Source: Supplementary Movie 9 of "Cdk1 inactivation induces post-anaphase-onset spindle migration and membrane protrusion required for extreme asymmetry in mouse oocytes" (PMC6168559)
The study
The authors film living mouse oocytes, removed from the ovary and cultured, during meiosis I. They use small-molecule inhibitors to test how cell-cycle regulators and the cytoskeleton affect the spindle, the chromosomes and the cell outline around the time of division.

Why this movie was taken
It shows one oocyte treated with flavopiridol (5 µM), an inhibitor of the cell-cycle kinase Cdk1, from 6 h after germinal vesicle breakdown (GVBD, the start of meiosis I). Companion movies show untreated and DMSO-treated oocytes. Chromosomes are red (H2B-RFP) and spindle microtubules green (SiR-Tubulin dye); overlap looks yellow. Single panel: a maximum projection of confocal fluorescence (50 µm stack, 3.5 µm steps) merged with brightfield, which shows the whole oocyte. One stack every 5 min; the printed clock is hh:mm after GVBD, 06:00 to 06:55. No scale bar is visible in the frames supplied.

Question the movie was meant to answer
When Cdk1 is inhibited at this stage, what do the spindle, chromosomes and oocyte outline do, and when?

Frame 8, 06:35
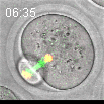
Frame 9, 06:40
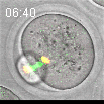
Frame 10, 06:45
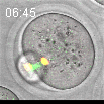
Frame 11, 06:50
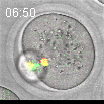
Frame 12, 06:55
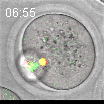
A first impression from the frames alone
The separated sets come back together more than the visible tilt seems able to explain. Seen: set separation falls by about half from its peak and the SiR-Tubulin bundle shortens to a rod. A shaded arc suggests the polar body overlaps the oocyte, so tilt contributes. Halving by tilt alone would need a turn of about 60 degrees (geometry), yet by eye the polar body's projected centre moves toward the cell centre by much less than that, and part of it still projects past the cell body. Inference: some real shortening is likely, through midzone disassembly, compaction by the furrow, or partial relaxation of the polar body, perhaps because sustained CDK inhibition makes the midzone short-lived. The notes report much smaller approach in the untreated and DMSO oocytes.

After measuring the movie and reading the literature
Polar body tips over; chromosome sets look closer
In one drug-treated mouse egg the two separated chromosome sets appear to come back together by nearly half, but the new small cell is tipping over at the same time, which probably accounts for most of it, and any real shortening left over is about what an untreated egg of the same study shows.

The test that would settle this, the 3D distance between the chromosome sets, cannot be run on a projected movie. What follows rests on one oocyte.

Flavopiridol triggers anaphase within 10 min and a polar body forms by 06:25. The first reader saw the sets then come together by half and argued that tilt could not account for it.

The approach is real in the projection (1 of 1). Simple colour masks give 28-29 px at 06:25-06:30 and about 13-14 px at 06:55. The bright polar body clips the merge and hides part of the outer set; correcting for this gives 28.9 to about 16 px, a 43-46% fall. The oocyte does not drift.

Meanwhile the polar body, flattened and edge-on at 06:25 (aspect 0.62), defocuses, overlaps the oocyte and rounds to 0.82-0.84 with a constant long axis. That is seen. Tipping is the inference. Its size depends on the pivot: about 32 degrees around the oocyte centre, 42 from shape, 58 if hinged at the neck. The first reader assumed the first. Only the last explains the whole fall; the others leave about 35% and 25% real shortening.

Some measurements go against tipping alone. The shape-based angle predicts about 25 px at both 06:35 and 06:40, where separation is 27.5 and 20.2 px. The inner set moves outward from 8 to 15 px, which fits a hinge but equally a real shortening. All angles come from fringed outlines.

A moderate real shortening would not need the drug. Untreated Movie 3, with its polar body still beside the oocyte, loses 28% of projected spindle length in 35 min; flavopiridol Movie 22 loses 23%; sets approach by 17% in untreated Movie 7 and 10% in DMSO Movie 8. Against this, 0 of 4 measured movies nearly halves in 25 min, no second oocyte with the same treatment and normal segregation was opened, and these values are not tilt-corrected either.

Fig. 2c shows this oocyte to 06:45 and the paper analyses only timing. The Methods describe maximum projections and exclude spindles that leave the horizontal plane from measurement. I found no plot of set distance after furrowing there, nor in the passages read from the nearest papers.

Verdict: the apparent near-halving is confirmed; tipping probably explains most of it (about 75%). Some real shortening is plausible and of a size seen in an untreated oocyte. A drug-specific midzone collapse is untested and unlikely (about 10%).

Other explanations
(1) Tilt alone, 3D distance unchanged (about 25%, within the best reading): needs about 56 deg and 24 um of depth difference; fits only the neck-hinge estimate. The first reader's objection assumed turning about the cell centre. (2) Drug-specific rapid shortening through a short-lived midzone (about 10%): for, fastest projected approach of the movies measured (1 of 1 against 0 of 4) and a residual of 25-35% in two geometries; against, flavopiridol Movie 22 shortens 23% versus 28% in untreated Movie 3, though Movie 22 was treated earlier and shows no chromosomes. Untested: no midzone marker. (3) Mostly real shortening by furrow compaction, without drug specificity (about 15%): for, spindle width narrows 12.4 -> 9.6 px before the approach and untreated Movie 3 shortens with its polar body still beside the oocyte; against, it does not explain the overlap and rounding. Polar-body relaxation is not supported: its major axis stays constant. (4) Clipping as the main cause: rejected; correction only changes 52-55% to 43-46%.

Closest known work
Nearest opened: PMC6168559, the source: same oocyte; reports elongation and midzone narrowing, excludes tilted spindles, no late shortening. PMC7341875 (opened by search words): same group, spindle length to 10 min after anaphase onset in horizontal spindles; no late re-approach in passages returned. PMC3969274 (opened by search words): Cdk1 inhibition in mouse oocytes, checkpoint and securin; no set distance in passages returned. Abstract only: PMC8448345, meiosis II spindle rotation; PMC6598993, re-approach of loci after DNA breaks in yeast telophase. Left as new: only unpublished numbers for one tilted oocyte and a late projected shortening in controls, neither established in 3D.

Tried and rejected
Oocyte drift: rejected. Raw R-B as the outer-set measure: biased by clipping, replaced. Fading of the outer set as proof that it left the stack: not used, confounded by clipping. Ellipse fit at 06:20 failed, not used. Green segmentation of Movie 7 merged with background, not used. DMSO distances after about 09:10 not counted, since a new spindle forms. Movie 3 set separation and Movie 10 distances were not measured. Movie 3, 7, 8 and 22 values are also projections and were not tilt-corrected.

